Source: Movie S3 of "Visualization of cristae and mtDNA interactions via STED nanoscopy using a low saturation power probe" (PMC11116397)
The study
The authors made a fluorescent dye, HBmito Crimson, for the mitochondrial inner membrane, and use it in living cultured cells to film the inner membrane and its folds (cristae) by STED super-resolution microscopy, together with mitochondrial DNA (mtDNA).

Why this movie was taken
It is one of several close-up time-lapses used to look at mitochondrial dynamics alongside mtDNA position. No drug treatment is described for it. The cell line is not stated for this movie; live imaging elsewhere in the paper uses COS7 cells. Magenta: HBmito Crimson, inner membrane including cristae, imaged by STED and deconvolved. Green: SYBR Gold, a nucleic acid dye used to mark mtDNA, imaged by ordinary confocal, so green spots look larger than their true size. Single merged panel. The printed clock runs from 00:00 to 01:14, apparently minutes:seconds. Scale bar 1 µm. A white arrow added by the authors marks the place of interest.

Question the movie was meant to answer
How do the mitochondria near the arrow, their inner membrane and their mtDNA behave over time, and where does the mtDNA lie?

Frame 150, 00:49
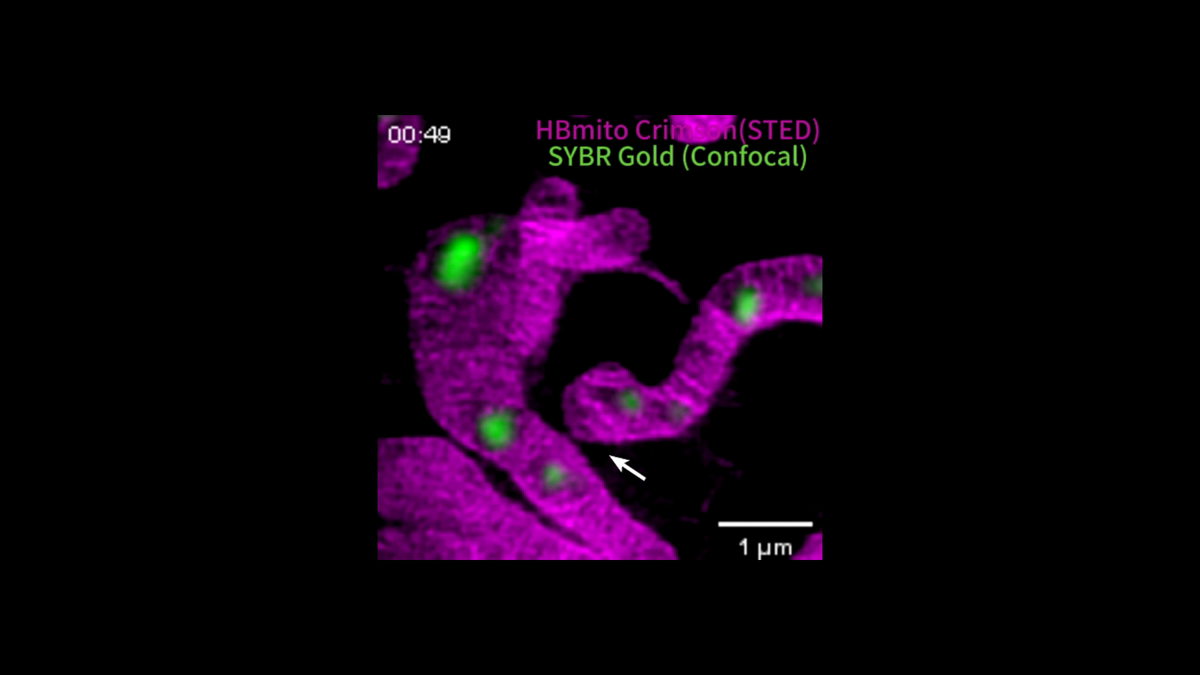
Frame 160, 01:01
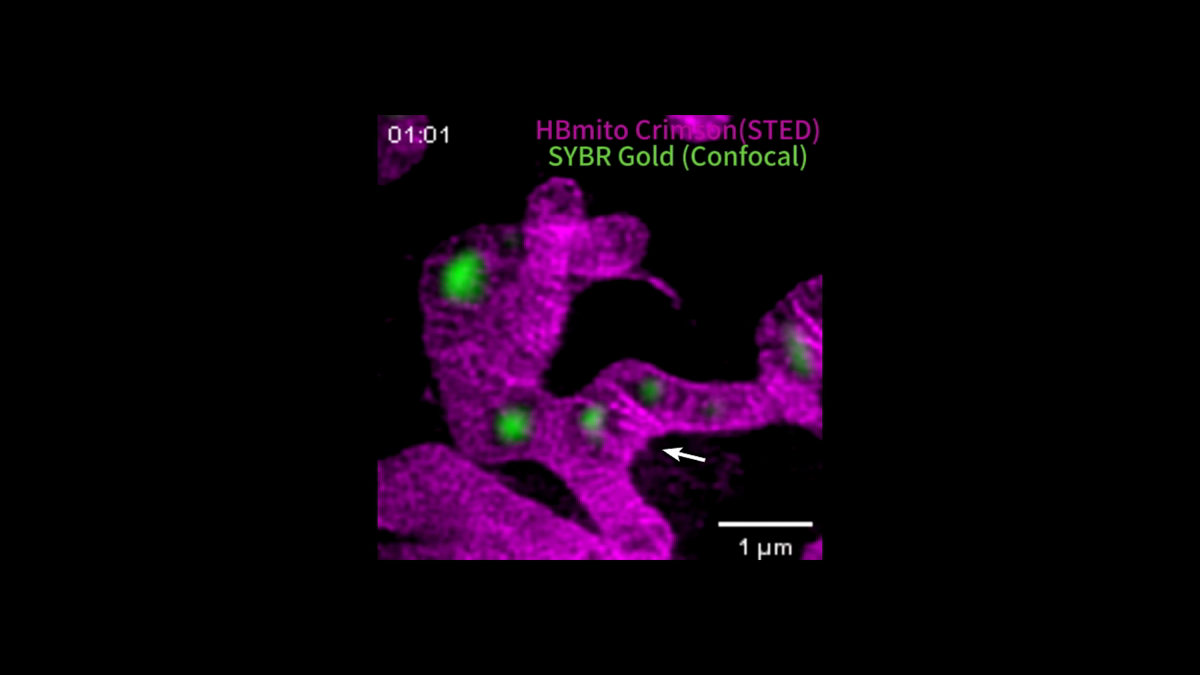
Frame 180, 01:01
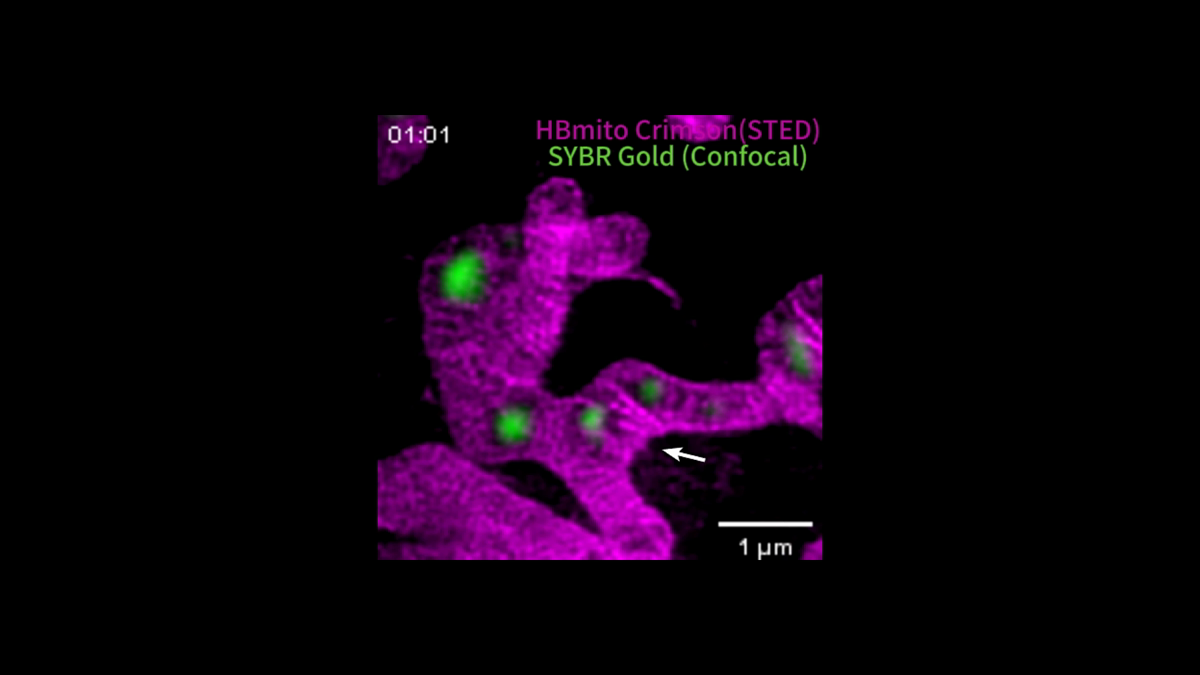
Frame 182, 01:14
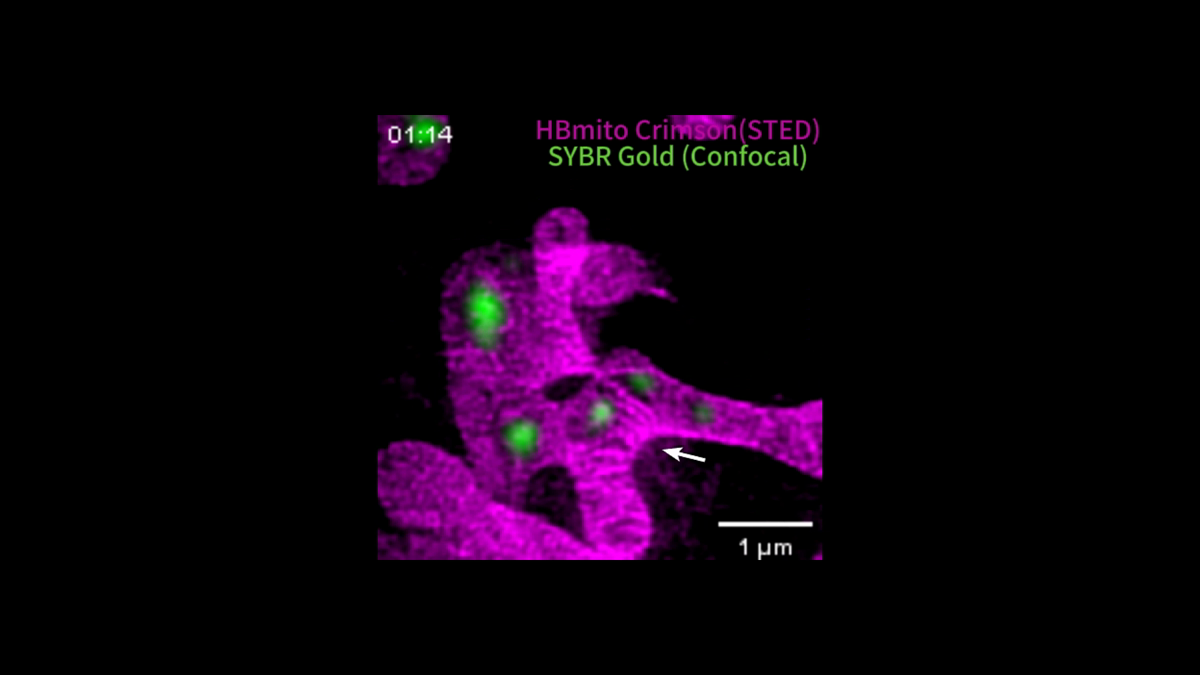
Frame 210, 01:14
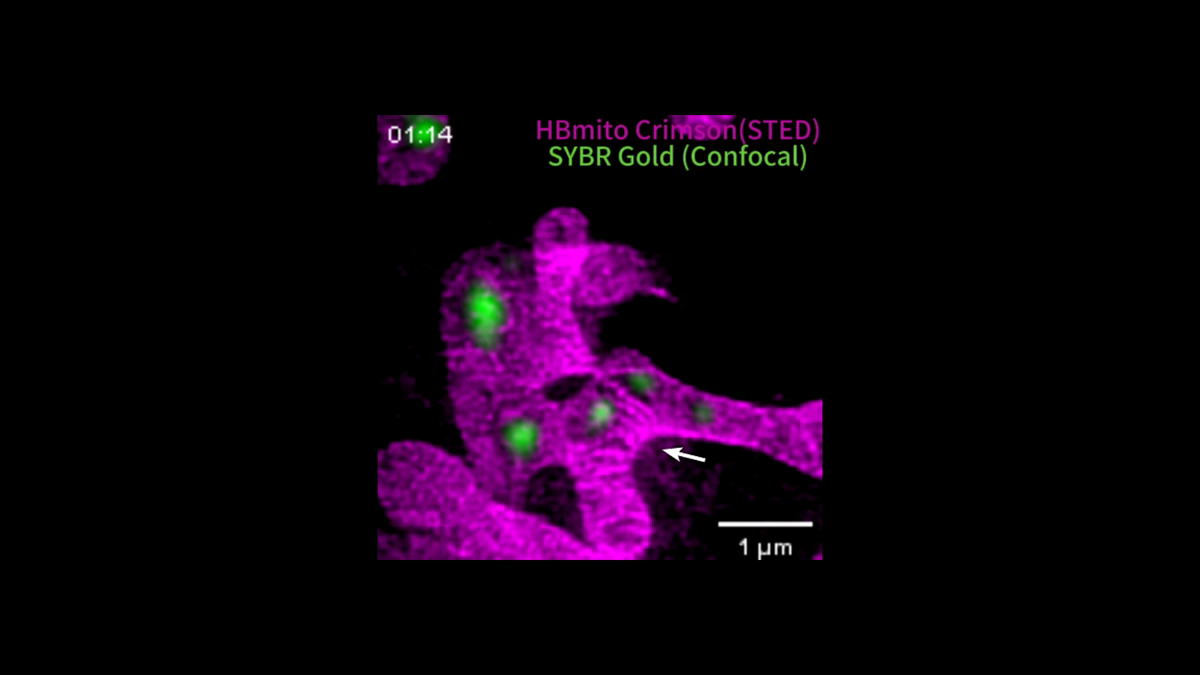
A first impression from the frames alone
A stack of folds persists between the two nucleoids, possibly an unfused inner-membrane partition. Seen: several strongly stained, nearly parallel oblique folds lie between the two nucleoids at 01:01 and still do at 01:14, with no SYBR Gold bridge. The nucleoids come closer without crossing the stack. Known: outer- and inner-membrane fusion are separable steps. Inference: most folds are probably the hook tip's own oblique cristae, already present before contact, but one or two could be the partners' inner boundary membranes pressed flat, leaving a joined outer membrane and divided matrix. Either way the stack could delay mtDNA mixing.

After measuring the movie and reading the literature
Membrane folds lie between DNA at fusion site
In the one filmed event, where two mitochondria appear to have joined, three to five bright parallel inner-membrane folds lie between their DNA spots in both of the two images taken after joining, and this movie cannot tell whether any of them still walls one side off from the other.

When two mitochondria fuse, the outer membranes join first and the inner membranes second. The first reader saw a stack of inner-membrane folds between the partners' DNA spots and asked whether one might be an inner wall that had not yet opened. No test that could settle this (matrix exchange, outer-membrane marker, tomography, longer filming) can be run on the movie.

The stack itself is real, in one event and in two of two exposures after contact, about 12 s apart. Between the hook's tip nucleoid and the neighbour's lower nucleoid lie roughly three to five nearly parallel folds, oriented at 33-34 degrees both times, with alignment at the 98th percentile but ordinary overall brightness. The nucleoids draw in from about 1.1 µm to 0.71 and then 0.54 µm, with no green between them, although the green display is clipped to zero.

What the folds are is unsettled. For ordinary cristae: oblique folds were in the hook tip before contact, and there are more folds than a partition needs. Against: the folds run within about 6-16 degrees of the hook's shaft, not perpendicular to it as the paper says branch cristae do, and roughly parallel to the contact line (from coordinates). A bright crotch-to-crotch path was no better than controls at 01:01 but beat six of six at 01:14. Overlap in depth also remains possible at 01:14, where the stack reaches 77% of the two layers added, within the 65-97% of a visible overlap.

The other movies lean towards the ordinary, weakly. In Movie S6, the one other STED fusion opened, folds between two nucleoids are visible by eye at 00:17 and 00:35 and largely gone by 01:10, though my alignment measure did not confirm them. In Movie S5 a dimmer aligned stack crosses an existing branch with no fusion filmed. A stack near nucleoids is therefore not proof of incomplete fusion.

The paper prints this event in Fig. 4c without remarking on the folds; its text reports inner-membrane remodelling before DNA transmission in S6. Partitions left by incomplete fusion are in print: Hu et al. describe 'cut-through cristae' in 10-15% of wild-type fusions, and Harner et al. proposed such a septum in yeast.

My judgement: ordinary cristae about 60%, a partition about 20%, overlap about 15%, artefact about 3%. That the stack delays DNA mixing is untested. Low interest.

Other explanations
1. One or two lines are the partners' unfused inner boundary membranes, about 20%. For: folds parallel to the contact line; path result at 01:14; uppermost fold continues into the hook's edge; reported in 10-15% of wild-type fusions. Against: path result at 01:01; too many folds for a partition alone. No marker can separate a crista, a partition and two pressed boundaries here.
2. Overlap in depth, or contact without fusion, about 15%. For: no depth data; the hook tip overhangs the neighbour at 01:14. In a visible overlap in this movie (3 of 3 exposures measured) overlap brightness is 65-97% of the two single layers added (202 vs 156+153; 195 vs 105+130; 200 vs 90+117). The stack is 57-62% at 01:01 and 77% at 01:14: disfavoured at 01:01, not excluded at 01:14. Against: outer edges look continuous at the lower crotch.
3. Deconvolution or noise artefact, about 3%. Against: same orientation in 2 of 2 independent exposures.
Delay of mtDNA mixing by the stack is untested: 1 event, filming stops about 12 s after the first joined image.

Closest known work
Nearest: PMC7603527 (opened), Hu et al. 2020, live Hessian-SIM (COS-7 in Fig. 5I) plus FIB-SEM in HeLa/HCT116. 'Cut-through cristae' cross the matrix fully; attributed to outer fusion without inner fusion; about 10-15% of wild-type fusions; more in OPA1 knockout. Same as the partition idea; differs in having 3D structure and no mtDNA channel in the passages read. Left as new: only the position of a fold stack between two nucleoids in STED, 1 event, with no proof of a partition.
PMC5138035 (keyword passages): Harner et al. 2016, yeast; outer fusion first leaves a planar septum of unfused inner membranes that becomes a lamellar crista.
PMC3981180 (keyword passages): contiguous mitochondria share potential flashes without matrix protein exchange; functional only.
PMC11385563 (keyword passages): commentary on the source; nucleoids in voids between cristae stacks.
PMC6712041 (abstract only): grouped cristae separated by voids that hold nucleoids.

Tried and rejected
Crotch-to-crotch minimum-cost path as a partition test: within controls at 01:01, better than 6 of 6 at 01:14; inconclusive, endpoints hand-placed, no known partition available as a positive control. Overlap by brightness: not decisive, since display scaling and deconvolution need not be linear. Fold analysis in S6 gave low coherence (0.08-0.31), so the S6 match rests on the eye alone. In a check I used 82 px per µm for S5; the only bar-like object found is 53 px, so its spacings are not used and its coherence, made with too broad a filter, is approximate. S6 nucleoid peak-finding returned many false hits and was not used. I withdrew my first statement that the folds lie across the branch: measured against the hook's shaft they run nearly along it.

